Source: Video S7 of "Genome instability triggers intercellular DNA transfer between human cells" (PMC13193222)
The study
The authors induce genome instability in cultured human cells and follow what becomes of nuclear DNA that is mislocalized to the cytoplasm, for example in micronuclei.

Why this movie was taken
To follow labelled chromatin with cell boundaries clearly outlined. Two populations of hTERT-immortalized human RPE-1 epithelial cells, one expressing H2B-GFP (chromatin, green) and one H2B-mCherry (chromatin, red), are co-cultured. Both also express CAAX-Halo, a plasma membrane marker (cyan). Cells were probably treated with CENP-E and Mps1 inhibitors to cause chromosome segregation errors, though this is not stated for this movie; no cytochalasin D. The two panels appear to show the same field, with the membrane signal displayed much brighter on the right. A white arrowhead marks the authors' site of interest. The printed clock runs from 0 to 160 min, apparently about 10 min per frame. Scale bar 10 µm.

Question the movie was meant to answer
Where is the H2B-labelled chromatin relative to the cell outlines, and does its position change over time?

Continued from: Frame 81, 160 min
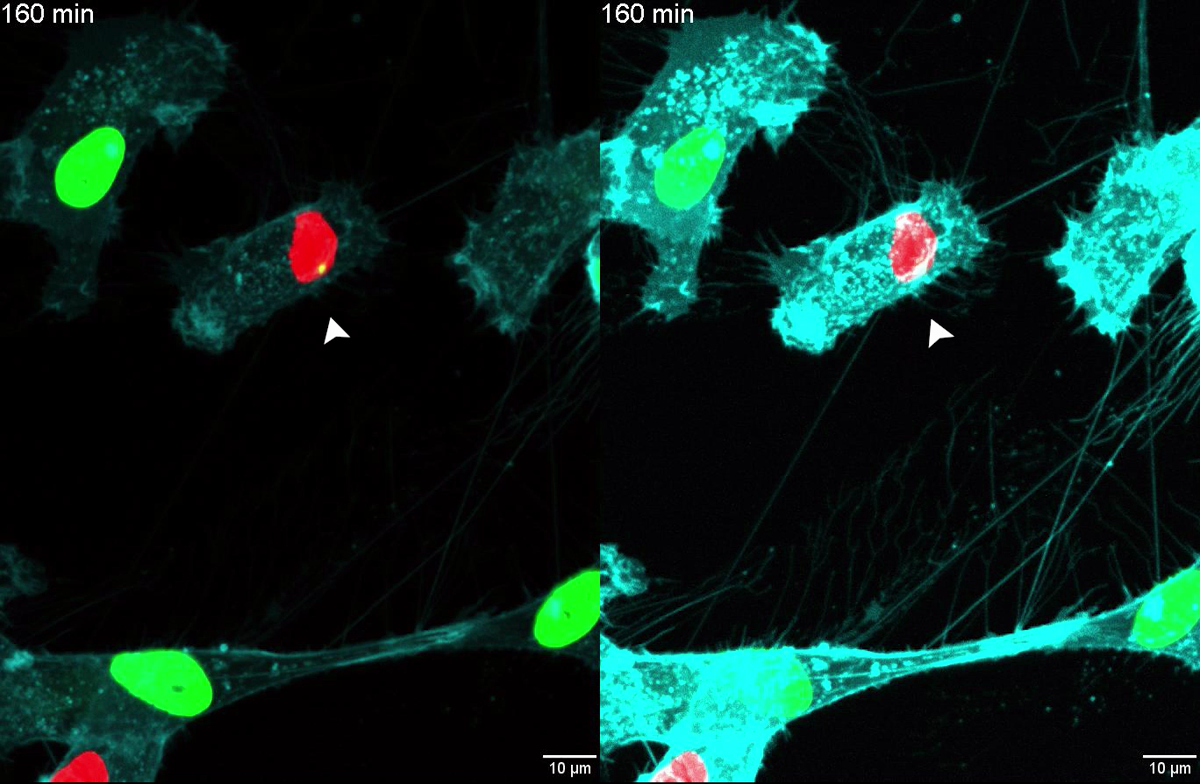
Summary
Migrating RPE-1 cells pull apart but stay joined by thin CAAX-labelled membrane threads, and one thread served as a route for displaced chromatin. At 0 min an interphase H2B-GFP cell held a small H2B-GFP fragment, probably a micronucleus, in its cytoplasm, and a thread about 34 µm long already joined its margin to an H2B-mCherry cell. The fragment reached the thread's foot by 20 min and lay in the thread outside the cell body by 40 min, mainly because the cell retracted. From 40 to 120 min it remained on the thread, with membrane tapering from both ends, while cell movements stretched the link to about 80 µm, swung it, and shifted the fragment back and forth. Between 110 and 120 min it moved some 12 µm along the thread as the H2B-mCherry cell spread toward it, then reached that cell's margin by 130 min, about 34 µm farther on. It lay close to that cell's nucleus by 140 min and overlapped the nuclear edge at 160 min. The thread persisted without its swelling, so the fragment probably slid along it; the driving force is unknown.

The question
The movie answers the position question clearly, but shows only partly that the chromatin entered another cell. The H2B-GFP fragment's position does change: inside the GFP cell's outline (0 min), outside its main body on a CAAX-labelled thread (40, 80 and 120 min), then within the H2B-mCherry cell's outline (130 to 160 min). The crossing itself happens between frames, so identity is inferred from tag, size, timing and reappearance exactly where the thread meets the recipient. The projection cannot separate cytosol from an engulfed compartment, the cell surface or thread lying over or under the cell. Until 150 min the fragment stays on the thread's straight continuation; only at 160 min is it off that line and still at the nucleus, which modestly favours the inside. Nuclear entry is not shown. The main nuclei stay within their cell outlines.

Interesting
1. The fragment stays on the thread for over an hour, then covers about 34 µm within 10 min, averaging at least 3 µm/min. This could mean engagement of motors or flow, or release from a constriction. In another retinal pigment epithelial line, ARPE-19, such threads contained F-actin but no microtubules, and bulges moved along them (PMC3310865), so actin-based movement is worth testing first. I am fairly sure of the speed change, not its cause. Seconds-scale imaging with actin and microtubule markers, plus acute inhibitors, could test this.

2. The linked cells carry different H2B tags, so the thread is unlikely to be a leftover cytokinetic bridge. It precedes the fragment's arrival and lengthens as the cells separate, so it may have been drawn out from an earlier contact, as seen when ARPE-19 cells part (PMC3310865). Confidence is moderate; its formation and open-endedness are unresolved. Earlier imaging and correlative electron microscopy would show whether the cytoplasms connect.

3. The fragment ends at the recipient's nuclear rim and leaves the thread's axis only between 150 and 160 min. This could reflect dynein-driven transport, perinuclear trapping or, less likely, nuclear attachment. Overlap is clear; docking is uncertain, since it rests on the last frames. Z-stacks with lamin, endosomal markers and cGAS, followed through mitosis, would test its location and fate.

